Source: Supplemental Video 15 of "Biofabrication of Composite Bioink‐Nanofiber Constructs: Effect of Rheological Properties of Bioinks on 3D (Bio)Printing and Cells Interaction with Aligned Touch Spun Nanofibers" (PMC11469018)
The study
The authors alternate 3D printing of cell-laden bioinks with touch-spinning of polycaprolactone (PCL) nanofibers to build multilayered constructs, and test how the flow properties of the ink affect the cells and their interaction with the fibers.

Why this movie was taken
It is one of a set comparing cell motility in different inks and in plain culture medium. Here BALB/3T3 mouse fibroblasts are in a blend of alginate, sodium carboxymethyl cellulose (SCMC) and laponite nano-clay, printed between layers of PCL fibers. Brightfield, 40× objective, no fluorescent marker; imaging began directly after printing, at 37 °C and 5% CO2, and the paper gives 24 h in total. The upper-right inset is a close-up of a few cells. Scale bar 100 µm. The first frame has a clock (hh:mm:ss:ms); the last has none and shows a different fiber pattern, so the file may join several fields or clips; this is unsure.

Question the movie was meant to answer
Do fibroblasts in this ink move, change shape or interact with the fibers, and if so, how?

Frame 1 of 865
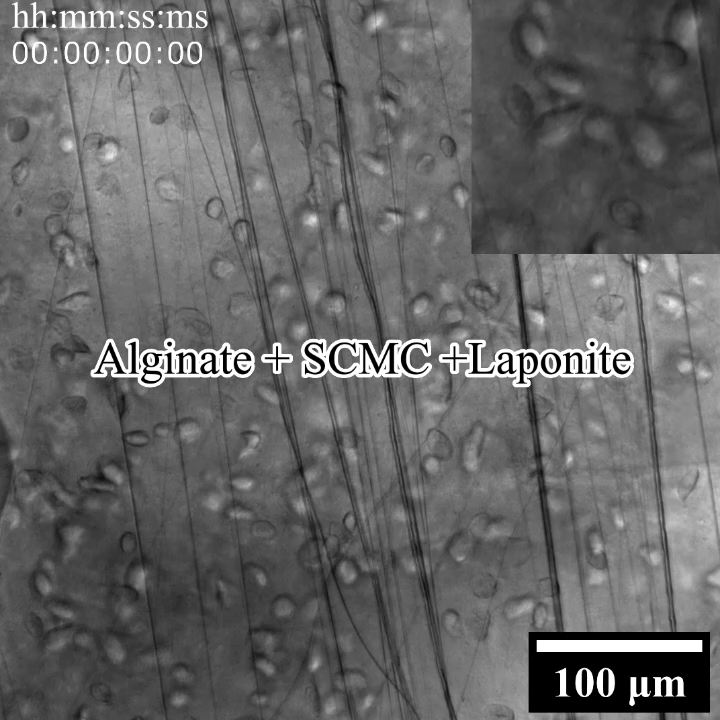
BALB/3T3 fibroblasts have just been printed into a soft, three-dimensional gel crossed by PCL nanofibers, and most have not yet spread. They are compact, round to oval bodies about 12–18 µm long, lying at several depths, so some are sharp and others are bright blurs. A few are angular or tapered, perhaps from extrusion or early protrusion, and a few pale, wrinkled outlines may be damaged cells; one frame cannot decide either.

Fibroblasts normally move by pushing out actin-rich protrusions, anchoring them through integrins and pulling with actomyosin. This ink offers little to hold: alginate and SCMC carry no integrin-binding sites, and mammalian cells lack enzymes to digest them. Laponite makes the ink shear-thinning, so it flows through the nozzle and stiffens afterwards; the clay may also adsorb serum proteins that cells can grip. The PCL fibers run roughly parallel, singly and in bundles, and once coated with protein could serve as adhesive tracks. Some cells overlap fibers here, but none clearly wraps around or stretches along one, so contact is unproven.

The experiment asks whether the cells can deform or rearrange this matrix enough to extend, migrate and find fibers, or stay rounded and trapped. Any drift shared by cells and fibers would be gel movement instead.

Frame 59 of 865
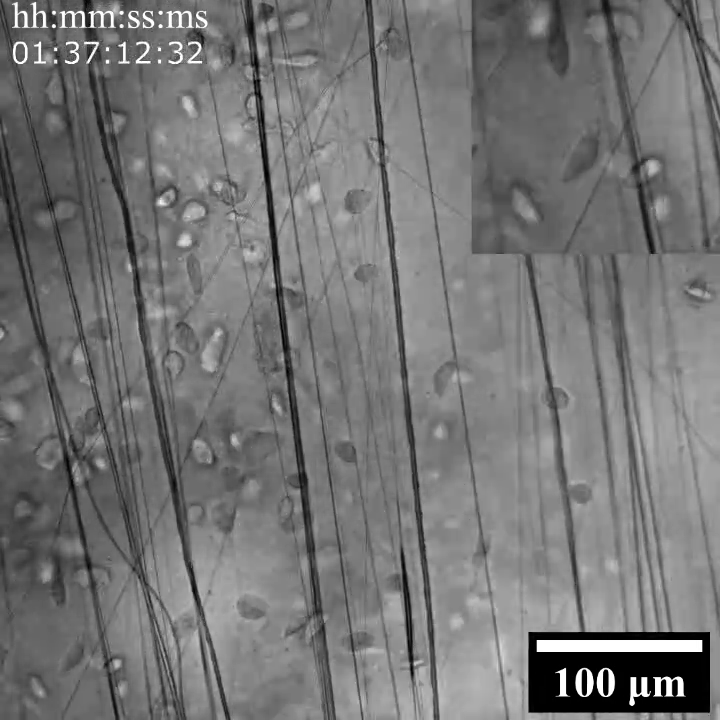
The fibroblasts stay confined during the first 97 minutes, with little travel and little clear change in shape. Recognizable cells, including a wrinkled cell lying on a fiber and an elongated cell beside two rounder neighbours, keep nearly the same spacing from one another and from a thick PCL bundle, to within a few micrometres. Yet the group sits about 150 µm from where it began, after focus was lost between about 34 and 54 minutes. So this is the same construct displaced as a unit, through stage repositioning or bulk gel movement, and not migration. Cells and fibers also shared a smaller drift earlier.

Even the already elongated cells look static. In the inset, which magnifies one corner of the field, a spindle-shaped cell keeps a length of about 21–23 µm and a width of about 8 µm from 0:53 to 1:37, so it neither extends nor rounds up measurably. Most other cells remain compact, and those overlapping fibers neither wrap around them nor elongate along them. Probably the ink offers too little adhesion, or too much confinement, for spreading or travel so far.

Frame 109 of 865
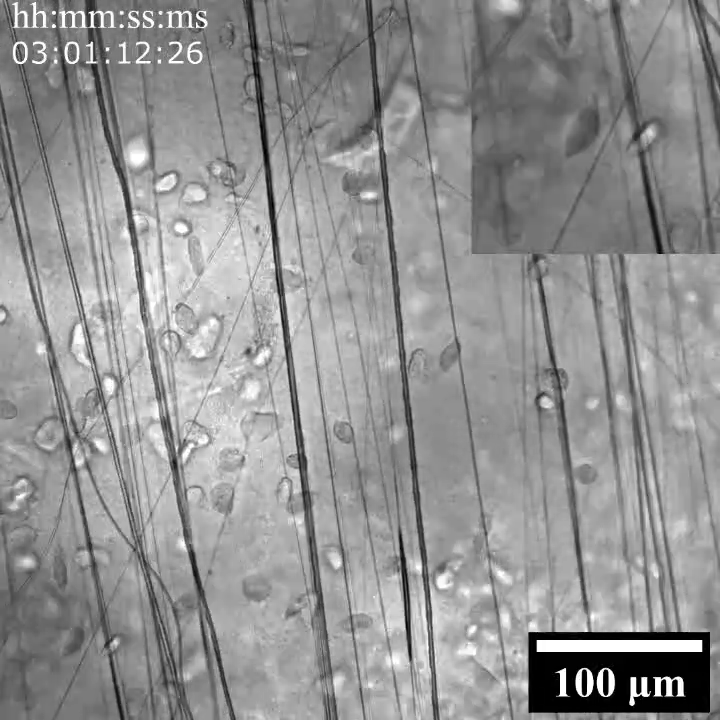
The construct now seems to hold two groups of cells: residents that stay in register with the fibers, and looser bodies that come and go. The residents, including the rounded trio, the slim cell below them and those near the fibers, shift together with the bundles by about 10–12 µm, so that step is drift. Meanwhile bright, rounded bodies appear and vanish within about 15 minutes; one beside the spindle cell is gone, and a new cluster has arrived near the scale bar. "Confined" was therefore too broad. Loosely held cells carried in liquid or yielding ink fit best, but moving through focus or active amoeboid migration remain possible, since none can be followed.

Some residents reshape in place. An oval cell beside a thick bundle becomes angular and lobed, and a crescent-shaped cell becomes a compact spindle against a thin fiber. Cortical actomyosin probably drives this; adhesion to PCL is not shown, because neither cell stretches along its fiber.

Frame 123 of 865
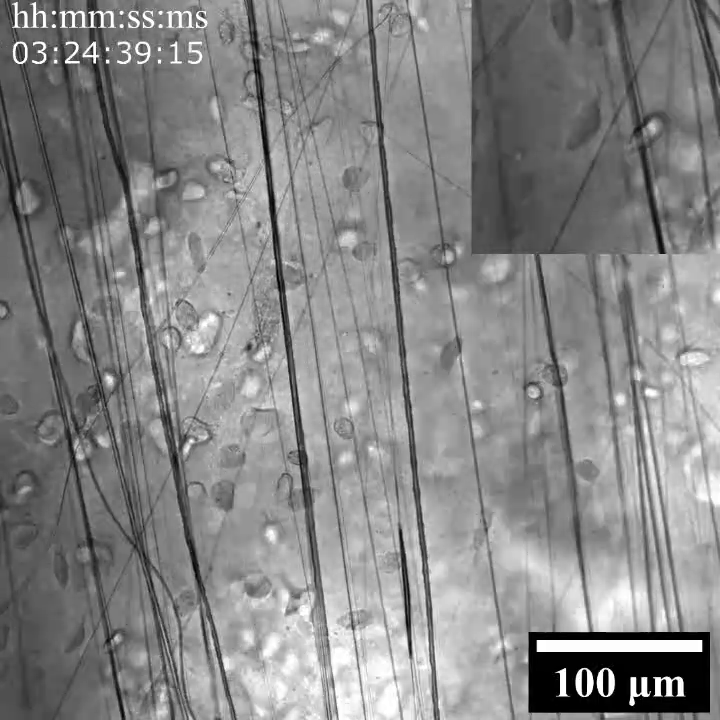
Material between the fibers is flowing, and it carries loose cells past the residents. An irregular sheet about 60 µm long, probably torn ink or debris, travels roughly 160 µm across several fiber bundles in 23 minutes, about 7 µm/min. Bright, rounded cells drift the same way at a similar rate. One pair appears to keep its spacing, which favours passive transport over crawling, since fibroblasts usually migrate at 1 µm/min or less. This corrects my earlier remark that none of the mobile material could be followed.

Most residents, and the fibers, stay in place, so the whole construct is not moving; the liquid or yielding ink probably lies at another depth. Holding is not universal, though. A small round cell gradually separates by about 8 µm from the granular cell on its bundle, in the direction of flow, and a crescent-shaped cell beside a spindle disappears after about 3:14, detached or out of focus. Remaining cells on fibers do not spread along them, so entrapment could hold them as well as adhesion.

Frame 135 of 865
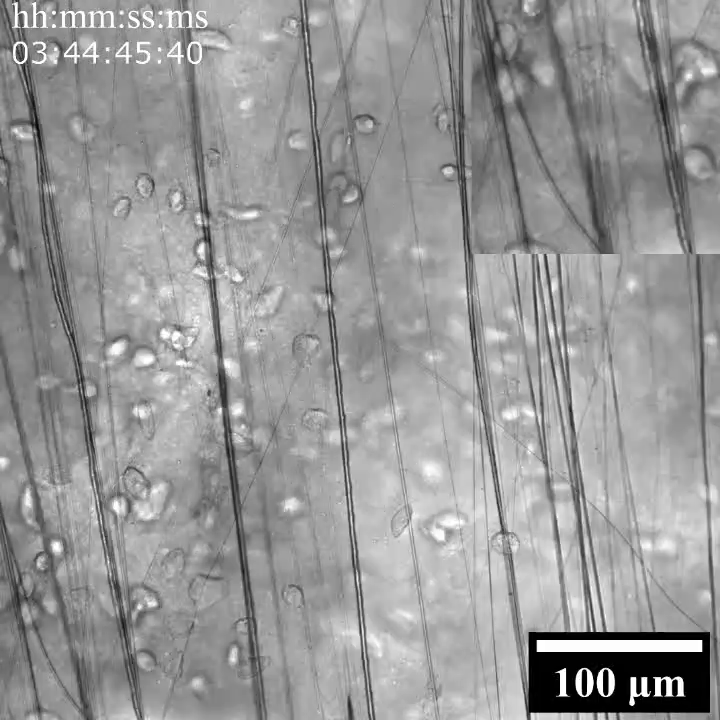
The liquid or yielding layer keeps flowing while the residents stay put. Over about 17 minutes, a broad bright-and-dark band sweeps past the fibers at about 10 µm/min; it may be a curved boundary of ink or medium at another depth, bending the light. The small round cell beside the granular cell now seems to break away fully: it probably travels about 30 µm and ends in a bright cluster, though identity is uncertain as bodies merge. The granular cell remains on its bundle, so retention differs between neighbours, through entrapment, stickiness or depth in the flow.

After 3:41, cells and fibers together shift about 105 µm within roughly three minutes. The oval-and-bright pair, the crescent-shaped cell and the granular cell keep their spacing, which indicates a stage move or bulk gel slip and no migration. Residents look paler and more sharply outlined, probably from refocusing rather than shape change. The inset's cells are lost from view, and no visible resident has spread along PCL.

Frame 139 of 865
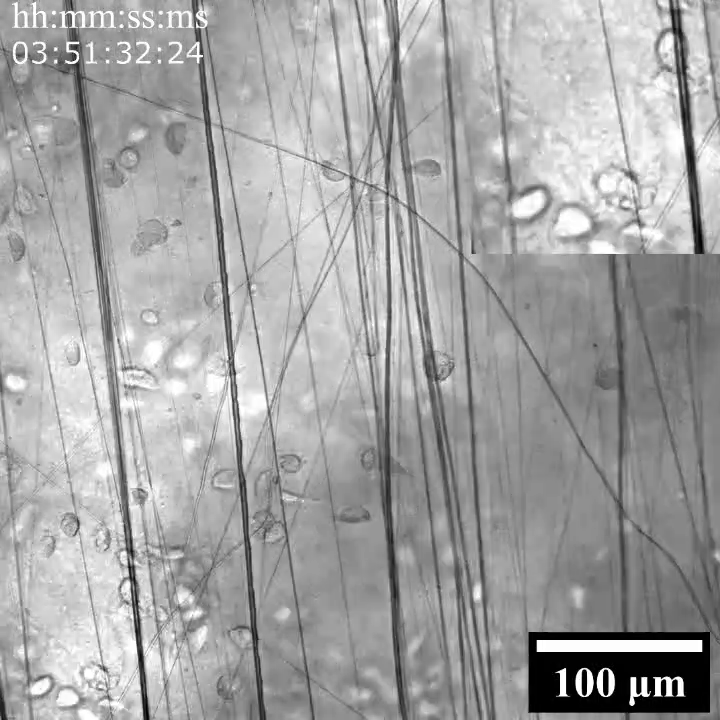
The fibroblasts are again carried as a group, and this jump says nothing about their own motility. Within about 3.5 minutes (3:48 to 3:51), residents and fibers shift together by roughly 210 µm. The rounded trio, the slim cell below it, the bright pair and the granular cell keep their spacing. A stage move or bulk gel slip explains this; the matching fibers argue against a splice to another field.

Before the jump, residents hold still while at least two blurred groups of bright bodies travel about 20 µm in the same direction, near 6 µm/min. Such matched motion supports passive flow at another depth.

One resident is an exception, and it may be held by a fiber. A small cell that overlapped a thick bundle at 3:44 lies about 13 µm further from it by 3:51, as a longer oval whose far end meets a thin neighbouring fiber. A faint streak already joins the cell to that fiber before the jump, so this is probably the same cell. Shear could be pushing it along the flow, or it could be pulling itself toward an anchored process; two or three frames cannot separate these.

The newly exposed region holds crossing fibers and mostly compact cells; those touching PCL, including a round one on a bundle, are not stretched along it.

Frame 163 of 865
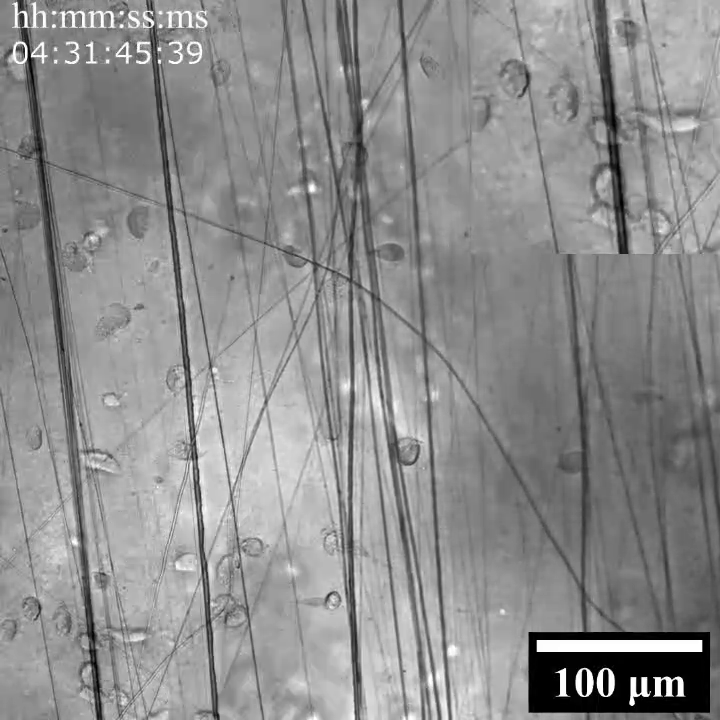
The residents hold still for over half an hour while the flow around them slackens and turns back, so gel retention still dominates over migration. By 3:58 cells and fibers have shifted together by about 55 µm, another stage move or gel slip; from then until 4:31 the residents keep their places relative to the PCL.

One cell changes shape sharply. Between about 3:51 and 4:05 the oval cell between a thin fiber and a thick bundle rounds up at its bundle-side end, its center moving about 7 µm toward the bundle, while a thin tail stays behind and ends at the thin fiber. A rear pinned to PCL while actomyosin rounds the body would fit, and this is the best candidate so far for attachment to a fiber. Shear on a cell stuck by its end could look the same. The body does not advance afterward.

A rounded cell enters near a bundle crossing at about 4:05 and drifts some 40 µm across it in 10 minutes, in the same direction as the bright loose bodies. After about 4:15 both it and those bodies reverse, and the cell creeps back only about 15 µm by 4:31. A shared reversal favours passive carriage by ink or liquid. Fewer bright, loose bodies remain, perhaps through settling or outflow. No resident spreads along PCL.

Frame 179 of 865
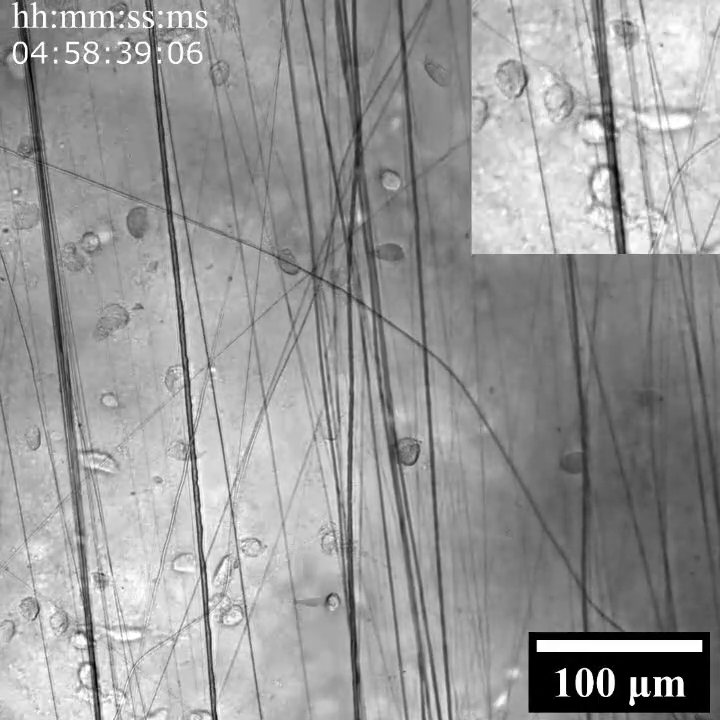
Most residents remain held, but the network around them is not completely fixed: thin PCL fibers shift or bend while the thick bundles hold still. A fiber near the inset group goes from nearly straight to clearly curved by 4:55, and the long fiber crossing the central bundles settles about 7 µm to one side, so the cell beside it now straddles it. Local yielding of the ink or release of fiber tension would fit. Cell pulling is possible, but no cell is visibly stretched along the displaced segments. Thin fibers are therefore poorer position markers than thick bundles.

The rounded cell at the bundle crossing leaves it, moving about 25–30 µm in 27 minutes with pauses, and stays round. This averages 1 µm/min, within a fibroblast's range, but the absence of visible protrusions and its shared direction with bright loose bodies favour slow drag or release.

The tailed cell keeps its thin tail without advancing, so any contraction there has not produced migration.

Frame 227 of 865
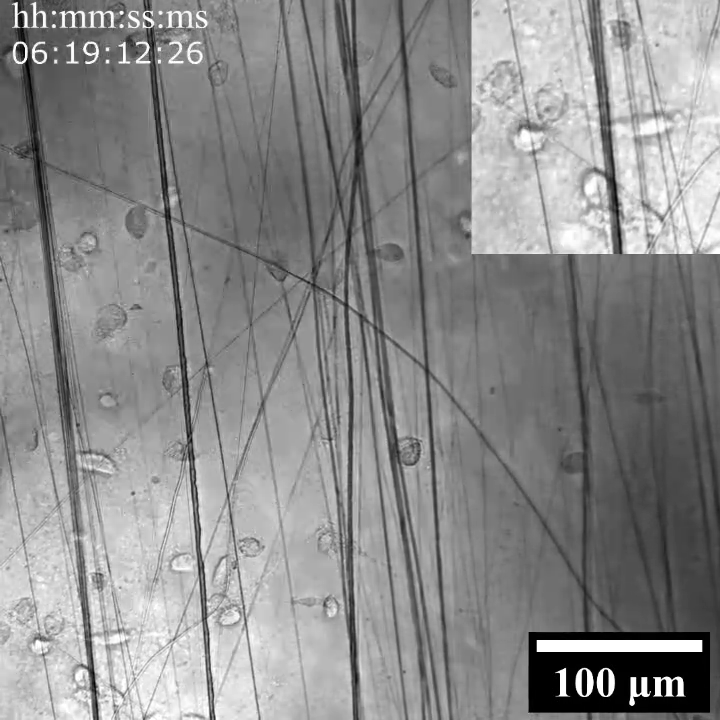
Loose cells keep being carried through the network, slowly enough now to be mistaken for crawling. The round cell that left the bundle crossing covers about 50 µm in 80 minutes in uneven steps. From about 5:25, however, two blurred bodies near it, apparently at other depths, follow nearly parallel paths with the same pauses and spurts, all covering about 25 µm in 47 minutes, near 0.5 µm/min. Such lockstep is not expected of independent fibroblasts, so slow flow or yielding ink is likelier.

The flow is not uniform. A blurred bright body passes the oval resident and slows at a thick bundle on a diverging path. In the inset, a bright rounded cell moves roughly 20–25 µm away from its bundle in the opposite direction, past two residents that barely shift. With no neighbour sharing its path, that cell could be squeezing through by weak-adhesion amoeboid movement, but it shows no protrusion and local ink movement remains possible.

The long crossing fiber partly straightens, its middle moving about 5–10 µm, and the oval cell straddling it becomes a smaller wedge alongside it. Meanwhile the left-hand bundles, with their cells, draw about 2 µm further from the right-hand ones. Slow widening of the network could pull the fiber taut without any cell traction, and the fiber may be what deforms the cell. The tailed cell still does not advance, and no resident stretches along PCL.

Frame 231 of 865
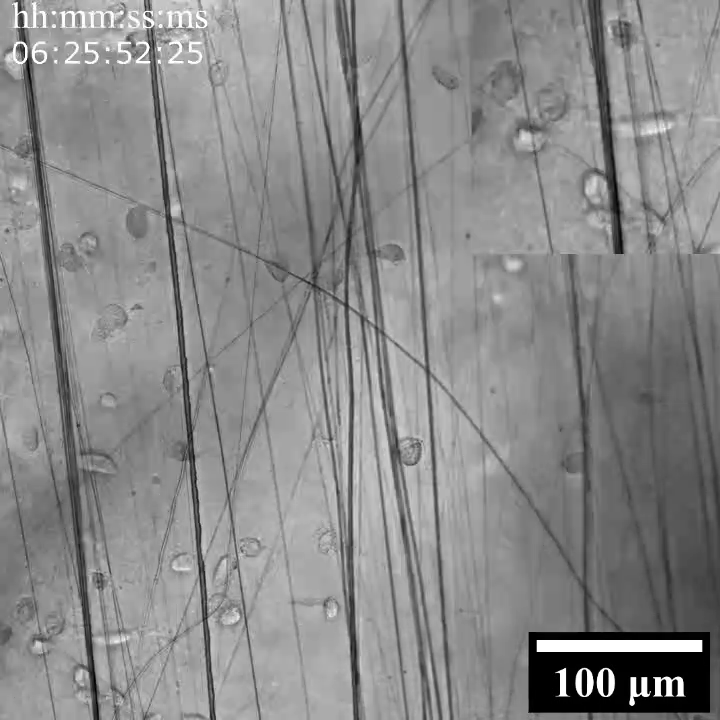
The residents stay locked in place for this 6.7-minute interval while loosely held material is still exchanged around them. The rounded trio, the straddling wedge-shaped cell, the inset cells and the thick bundles keep their positions to within a micrometre or two. That is too short a time to rule out slow crawling, but it shows no burst of migration. A body at the inset's edge is gone within about 3 minutes, and two blurred bright bodies have appeared just below the inset by 6:25. Such rapid turnover fits flow or movement through focus better than fibroblast crawling, so passive transport continues even if a few slower cells migrate.

The tailed cell's tail looks thinner, and a crescent-shaped cell at the edge looks more oval. However, shading has changed on many stationary cells at once, probably because material or a liquid boundary moved through the light path, so these are not secure shape changes. No resident has spread along PCL.

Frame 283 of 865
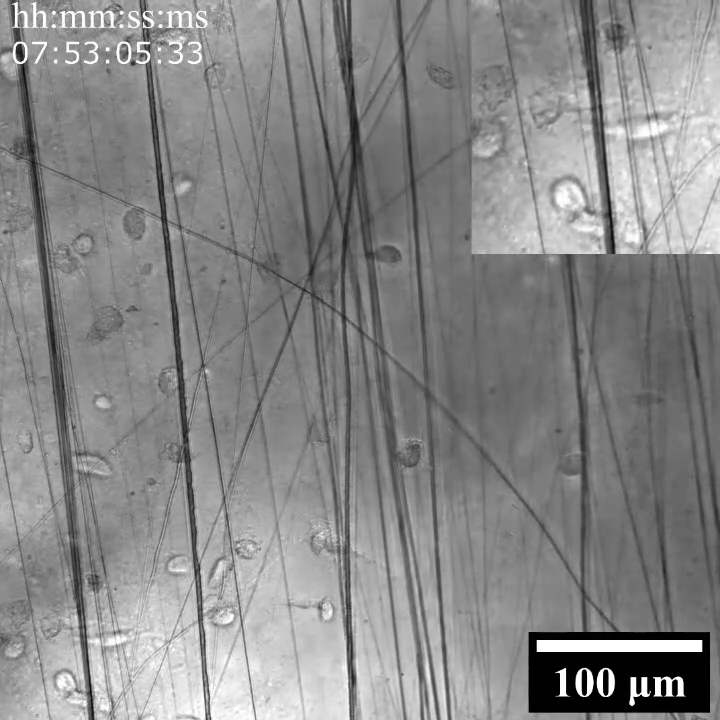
The network loosens in small slips, and this moves a few rounded cells that might seem to crawl. After the roughly 3 µm drift shared with its bundle is removed, the bright inset cell ends about 12–15 µm farther from that bundle and a second bright cell about 7 µm farther. Most of both movements falls between about 7:13 and 7:40, and they start together. A thin strand can be seen running from the first cell past the second, so yielding of that strand or the ink around it explains the shared slip better than two cells deciding to crawl at once. The spindle beside them stays put. Another bright cell shifts about 12 µm along a thick bundle, but it remains rounded and gives no sign of gripping it.

The construct also keeps widening: left-hand bundles and the cells among them move about 2 µm further from the right-hand bundles. The long crossing fiber's middle settles roughly 5 µm toward a straighter course, as it would if drawn taut, while the wedge-shaped cell on it gradually fades, probably through defocus or a change in its surface. Release of cell tension is possible but not needed.

A beaded strand crossing the central bundle beside the granular cell darkens to look like a tapering trail about 30 µm long. It lay there at the start of the interval, so a change in shading is likelier than a new protrusion. The tailed cell remains stationary.

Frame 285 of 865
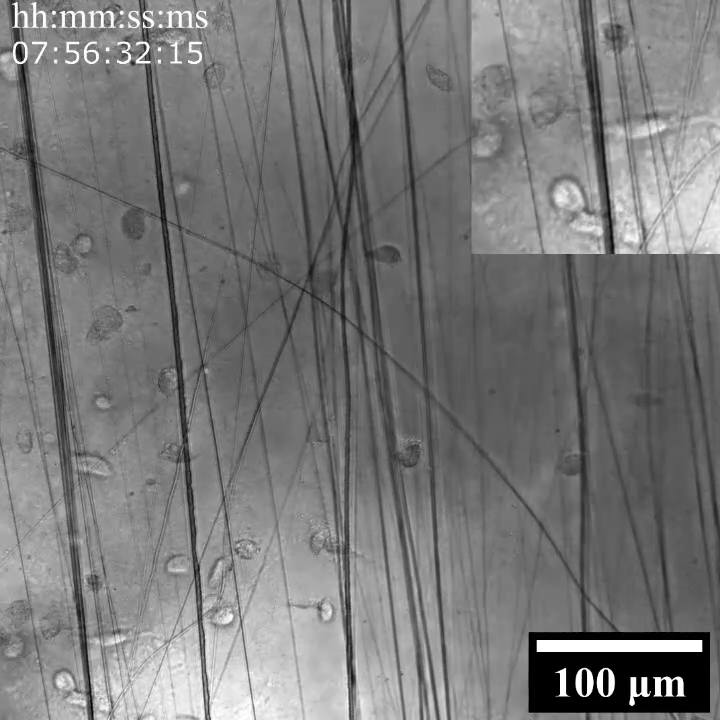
The residents stay held over these 3.5 minutes. The rounded trio, the tailed cell, the granular cell and the bright inset cells keep their places against the thick bundles to within about 1–2 µm. Crawling at the 0.3–0.7 µm/min estimated earlier would cover only about 1–2.5 µm in this time, so the pause neither supports nor rules out slow migration.

In the inset, an angular, wrinkled cell beside the bundle becomes rounder and fuzzier, mostly within the first half of the interval. Cortical tension could round up a weakly attached cell this quickly, but its neighbour also loses its sharp texture and the spindle dims, so a small change in depth or focus is likelier.

The granular cell's faint trail stays in place, so that material is probably caught on the cell or bundle rather than drifting by. A dim body is clearer near the central fiber crossing, probably at another depth. No cell visibly spreads along PCL.

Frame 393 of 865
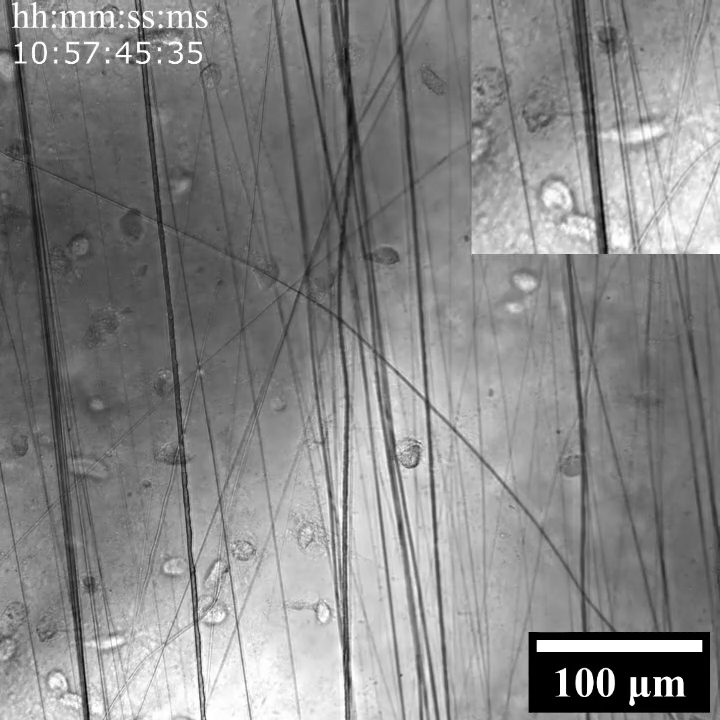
The residents are now almost immobile: three hours is long enough for sustained crawling to show, and at the earlier 0.3–0.7 µm/min a cell would cover 50–120 µm. The tailed cell, rounded trio and cells near the right-hand bundle keep their places among the fibers. The bright inset cell gains only about 1–2 µm on its bundle, so its earlier movement has stopped, which fits a transient slip better than sustained migration. Left-hand bundles and their cells shift about 3 µm while those on the right stay put, so the network is still widening slowly. Within the central bundle, where held and shifting sides meet, strands begin to part.

The granular cell beside that bundle moves about 4–5 µm, somewhat more than its neighbours. Its dark trail pales by about 8:10, leaving a thin beaded strand in the same place, so lighting changed its look and nothing was retracted. The wrinkled inset cell is sharp and angular again, supporting the defocus explanation. Two bright bodies emerge after about 8:56 and then drift together only about 10 µm, so flow around them has probably slowed. No cell spreads along PCL.

